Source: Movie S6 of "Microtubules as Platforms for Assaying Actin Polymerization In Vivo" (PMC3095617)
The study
The authors fuse candidate actin regulators, or fragments of them, to a microtubule-binding domain (MBD, from human MAP4). They express these fusions in cultured cells and examine whether actin or actin-assembly proteins are found along microtubules.

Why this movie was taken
It tests a shortened piece of mouse N-WASP. The construct, MBD-VV, carries only the two WH2 domains (VV), which bind actin monomers; the C-terminal connector and acidic (CA) regions are absent. A live B16-F1 mouse melanoma cell co-expresses EGFP-tagged MBD-VV and mCherry-tagged p16B (ArpC5B), a subunit that marks the Arp2/3 complex. The two panels show the same cell in greyscale by epifluorescence: MBD-VV on the left, p16B on the right. Cells were plated on laminin and filmed at 37°C. There are 50 frames; the printed clock is in seconds and reads 490 in the last frame (no number is visible in the first), which suggests about 10 s per frame. Scale bar 10 µm.

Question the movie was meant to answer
Where is the Arp2/3 marker in this cell over time, and how does its distribution compare with that of MBD-VV?

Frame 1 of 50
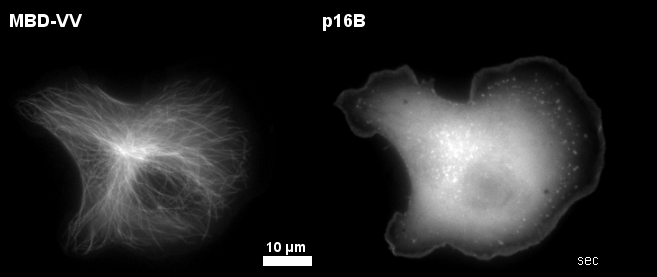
This B16-F1 melanoma cell is running two cytoskeletal systems side by side, and the experiment asks whether part of N-WASP can link them. Normally N-WASP works at membranes: its WH2 domains (VV) deliver actin monomers, while its CA region binds and activates the Arp2/3 complex, which then nucleates branches on existing filaments. MBD-VV keeps the monomer-binding part, loses CA and is tethered to microtubules, so if CA is the main link to Arp2/3, p16B should not follow the microtubules.

At the outset MBD-VV decorates a radial microtubule array that converges beside the nucleus, probably at the centrosome, and fans into the cell's protrusions. Arp2/3 is arranged differently. It forms a thin rim along the broad, rounded front and the smaller lobes, as expected where branched actin builds lamellipodia on laminin, while the concave edges between them largely lack that rim. It also sits in discrete puncta behind the front and in a cluster near the microtubule focus; these are probably endocytic or vesicle-associated actin sites, though p16B alone cannot identify them. The cluster shares the microtubules' central region, but p16B traces no filaments there. Haze from the thick cell body could hide weak binding, so the thin periphery is the fairer test.

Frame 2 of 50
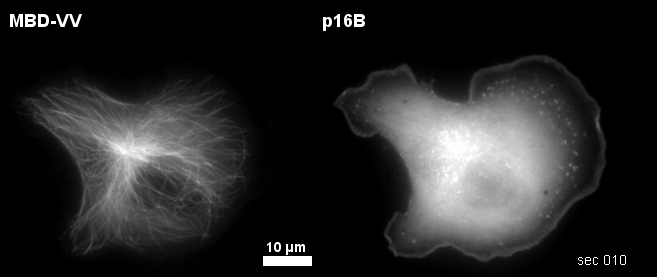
Over these 10 s the cell keeps its shape and the two systems stay separate. Arp2/3 still lines the front and smaller lobes as a thin rim, although the edge has barely advanced. That fits continued branched-actin assembly there, perhaps offset by rearward flow, but p16B position alone cannot measure turnover.

The Arp2/3 puncta near the nucleus are the more changeable pool: their pattern has shifted, whereas many behind the front remain recognisable. The perinuclear sites could be moving vesicles, or sites gaining and losing Arp2/3; at one image per 10 s these cannot be told apart, and a small focus change could also contribute to the brighter centre.

MBD-VV stays on the radial microtubules, with only slight shifts in individual filaments. In the thin periphery p16B still traces none of them, consistent with VV alone being unable to recruit Arp2/3 detectably.

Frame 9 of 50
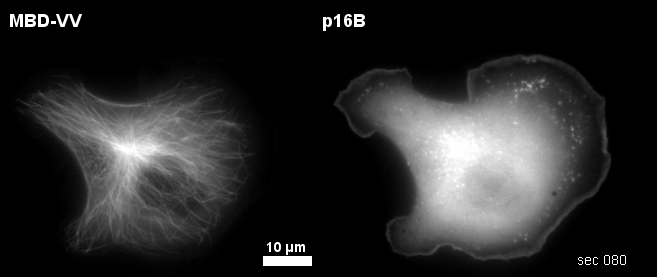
The cell is now creeping toward its broad front. Over 70 s the front gains roughly 1-1.5 µm in places, while the concave edge opposite draws in by less than a micrometre and carries its bordering microtubules with it. The Arp2/3 rim persists along the front and lobes, consistent with branched-actin assembly slightly outpacing rearward flow there, while contraction probably pulls in the rear. A short stretch on the side of the front is brighter in Arp2/3 at about 20-30 s and then fades, probably a small fold or ruffle. The fine spikes on the concave edge between the upper lobes disappear.

The clearest change is in the Arp2/3 puncta behind the upper front: from about 60 s they crowd together, and by 80 s they form a bright, irregular cluster, while puncta farther along the front change less. Focus shifts between 70 and 80 s and sharpens this step, but the crowding begins before it. This suggests local Arp2/3 recruitment, perhaps at endocytic membranes or vesicles.

That cluster lies near the outer reach of the microtubules but does not reproduce their filament pattern. MBD-VV stays on the array, so there is still no visible sign that VV recruits Arp2/3.

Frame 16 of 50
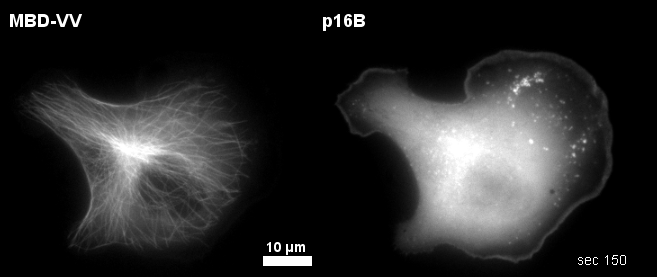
The cell is strengthening its polarity: it maintains branched-actin assembly at the front while dismantling a competing protrusion. At the lower rear lobe, the Arp2/3 rim fades over about 40 s and the edge draws back by up to roughly 2 µm, as expected if contraction or adhesion release wins once branched assembly stops. The upper rear lobe keeps its rim. Along the upper front the margin gains about another micrometre. A kink on the side of the front briefly concentrates Arp2/3, probably a small fold or ruffle, then smooths out.

Behind the front, the Arp2/3 cluster lengthens and brightens, a second group gathers farther along, and a few isolated puncta intensify nearer the cell body. The main cluster has now lasted at least 70 s. In other mammalian cells, endocytic proteins are recruited to single clathrin-coated sites mostly in the 20-30 s before scission (PMC3323523), so longer-lived vesicles or repeated recruitment seem likelier here.

MBD-VV remains filamentous; p16B still traces no microtubules, even beside these growing clusters.

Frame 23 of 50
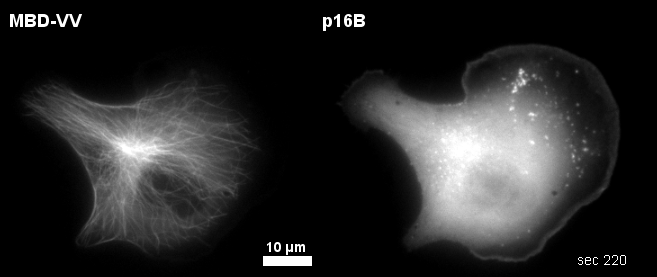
The cell is becoming more clearly polarised, because the upper rear lobe now loses its branched-actin edge as the lower one did earlier. Its Arp2/3 rim thins from about 170 s, is roughly half gone by 200 s, and by 220 s survives only as a short stretch. The lobe shrinks back by 1-1.5 µm, leaving small spikes, probably retraction fibres or residual actin bundles. The lower rear lobe narrows to a point as its edge draws in further. The front keeps its rim and advances about 1-2 µm, so protrusion is now concentrated there. Competition for a shared pool of actin regulators could link these changes, but so could local signalling or contraction.

Some microtubules reach about 2 µm farther toward the advancing front, by growth or transport. The main Arp2/3 cluster persists but changes from a band along the front to a more compact group trailing toward the cell body, which further favours a persistent compartment or repeated recruitment. Its brightest part leaves a faint haze in the MBD-VV channel, about a tenth as strong, which cross-talk between channels or thicker cytoplasm could give. Even where microtubule ends approach the second group, p16B remains punctate and does not outline MBD-VV filaments.

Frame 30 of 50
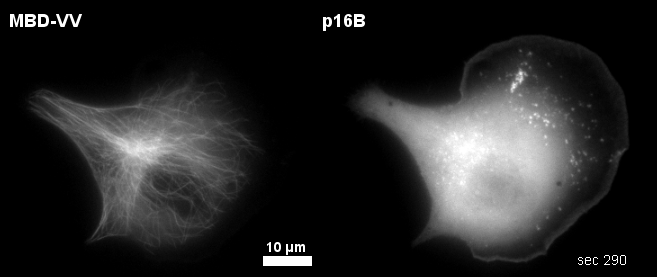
The cell is now converting its upper rear lobe into a retracting tail while the front keeps advancing. The lobe loses its remaining broad edge from about 240 s and tapers, its tip withdrawing roughly 2 µm. The lower rear tip and the concave edge between them also draw in, together with their microtubules, which become more tightly packed in the tail. Contraction and adhesion release are the likely drivers.

The Arp2/3-rimmed front gains another 2-2.5 µm along its upper part, while most microtubule ends stay well behind it. An Arp2/3-rich kink appears on its side at about 230 s and travels about 7 µm along the edge in 60 s, probably a fold or the boundary between regions protruding at different rates.

The main Arp2/3 cluster survives, now elongated and compact, with a nearly constant total signal. The bright foci of the second group give way to smaller, more scattered puncta, so the two groups do not behave alike; the main one again favours persistent or repeatedly recruiting sites. Even along the densely packed tail microtubules, p16B shows only diffuse signal, so VV still gives no detectable Arp2/3 recruitment.

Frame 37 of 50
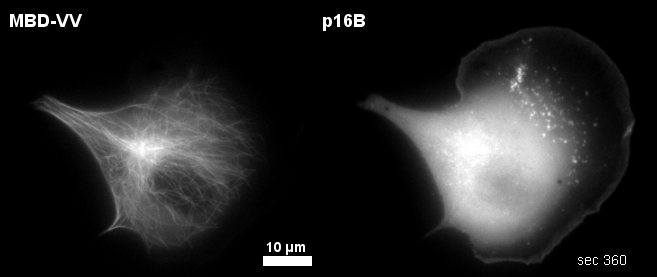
The cell's body is now following its front, so this looks more like whole-cell movement than reshaping of the edges. The Arp2/3-rimmed front gains another 1-2.5 µm, most along its upper part, the microtubule focus shifts forward by about a micrometre, and the tail tip and concave rear draw in by about 2 µm. The lower rear tip shrinks to a thin thread, probably a retraction fibre still attached to laminin. Rear contraction and adhesion release probably drive this, though neither is labelled.

The kink in the front travels about 5 µm along the edge and gains Arp2/3 signal from about 340 s, probably as a small fold or ruffle.

The main Arp2/3 cluster stays nearly still while the front moves away, and the second group spreads into a trail linking with it. That favours persistent sites over a wave carried with the edge. MBD-VV filaments bundle tightly in the narrowing tail, yet p16B remains diffuse there apart from faint spots, so Arp2/3 recruitment by VV is still not detectable.

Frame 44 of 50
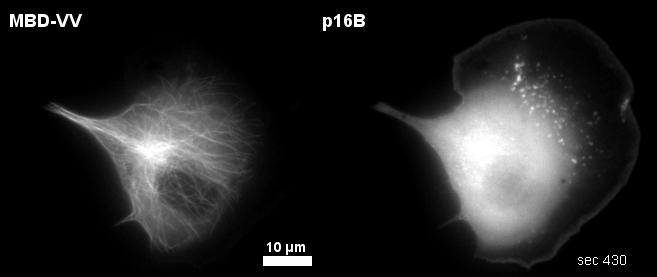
The cell keeps moving as a unit, and its rear yields faster than before. The concave edge draws in steadily by about 3 µm. The tail tip, already creeping forward, also withdraws about 3 µm as the tail thins, speeding up from roughly 1 to more than 2 µm per minute between about 340 and 390 s. Because the tip was already moving, this fits adhesions to laminin that slip under contraction and then weaken, rather than a firm hold followed by sudden release, though neither adhesion nor contraction is labelled. The microtubule focus moves forward another 1-2 µm.

The front keeps its Arp2/3 rim and gains about 2 µm, while the outermost microtubule ends hardly advance, so protrusion there does not need microtubules close behind the edge. The kink travels about 6 µm along the front and deepens into an Arp2/3-rich notch as its neighbours protrude, more consistent with a fold or locally lagging edge than a site of faster advance.

The main Arp2/3 cluster loosens into the trail without following the front. Tail microtubules pack still tighter, but p16B outlines none, so VV recruitment remains undetectable.

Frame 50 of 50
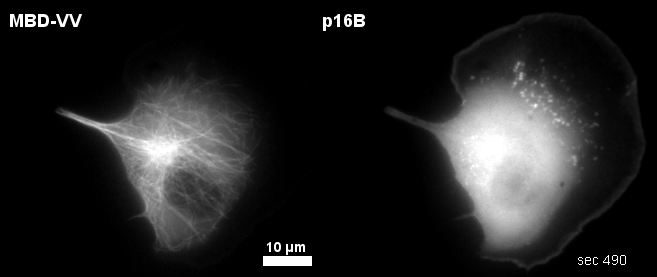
The cell completes its shift forward as the rear catches up. The tail tip withdraws about 2.5 µm at an even rate, so the tail's hold on the substrate still seems to be slipping continuously. The lower thread shortens, and the microtubule focus moves forward 1-2 µm with the body. The Arp2/3-rimmed front gains about 1 µm although the microtubule ends do not follow.

The notch in the front persists until about 460 s, then shifts along the edge, loses Arp2/3 and flattens, as expected of a fold or lagging segment being absorbed. The main Arp2/3 cluster stays in place within its trail but dims by roughly 40%, so its sites are probably losing Arp2/3. Puncta behind the nucleus become more distinct, probably vesicle-associated sites; focus could contribute to both changes.

Throughout the movie, visible Arp2/3 structures are the lamellipodial rim and puncta, not MBD-VV filaments, even along the exposed tail microtubules. Beneath the diffuse p16B signal lies at most a faint microtubule-aligned texture, which cross-talk or cell thickness could give. In the companion movie of MBD-VVCA, p16B instead traces the microtubules plainly. VV alone therefore gives no clear Arp2/3 recruitment, consistent with CA being required.

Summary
This melanoma cell migrates by building branched actin at its front while its rear retracts. Arp2/3 (p16B) rims the lamellipodia and marks internal puncta, whereas MBD-VV labels a radial microtubule array focused beside the nucleus. At the outset, Arp2/3 rims the broad front and two rear lobes. The lower lobe loses its rim by about 150-160 s and the upper one between about 170 and 230 s; both retract, leaving a single protruding front. The upper lobe becomes a tail whose tip withdraws from about 200 s and speeds up two- to threefold between about 340 and 390 s, probably as adhesions slip and weaken under contraction. Over 490 s the front advances roughly 8-11 µm along its upper and side parts, the tail tip withdraws about 10 µm and the microtubule focus moves forward about 6 µm. An Arp2/3-rich fold travels nearly 20 µm along the front (230-460 s). Arp2/3 puncta gather behind the upper front from about 60 s and persist, later loosening into a trail and dimming in the last minute. Microtubules pack tightly in the narrowing tail, yet Arp2/3 visibly outlines none of them.

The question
Arp2/3 stays in the lamellipodial rim and puncta, plus diffuse signal in the thick cell body; MBD-VV stays on microtubules. The distributions differ throughout. Frame 1 shows this from the start, and frames 37 and 50 are the strongest test, because densely labelled tail microtubules have only diffuse p16B. Some puncta overlap the microtubule zone without forming filaments.

The movie answers the localisation question well for this cell, with one limit. Fine detail in p16B matches the microtubules weakly (correlation about 0.2-0.3), with a tenth to a quarter of the contrast seen in the companion movie of MBD-VVCA, where p16B plainly traces microtubules (about 0.8). MBD alone gives about 0.05. Cross-talk between channels or cell thickness could produce this trace, but very weak binding is not excluded. The comparison supports a requirement for CA, the part of N-WASP that binds Arp2/3 (PMC5609757). Actin is not labelled here, so actin-monomer binding by VV is untested; in the companion movie of MBD-VV with actin, actin does not visibly follow the microtubules.

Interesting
1. Arp2/3 puncta form a long-lived cluster that stays nearly fixed while the front moves away. They could be vesicles, endocytic sites or repeatedly recruiting patches. Persistence of the group is fairly certain; its identity is not. Image faster with clathrin, endosome and actin markers, adding TIRF.

2. The rear lobes lose Arp2/3 one after the other while the front persists. This could reflect competition for shared regulators, local Rac loss or contraction. The sequence is clear; the cause is a guess. Image a Rac sensor, or photoactivate Rac in one lobe and watch the others.

3. The front outruns the microtubules: on the side of the front, the gap between its edge and the outermost visible ends roughly doubles, from about 6 to 12 µm. Protrusion may not need nearby microtubules, or MBD-VV may alter their dynamics. I am moderately confident in the widening, since faint ends could be missed. Compare with cells expressing a low level of labelled tubulin or EB3, and add nocodazole.

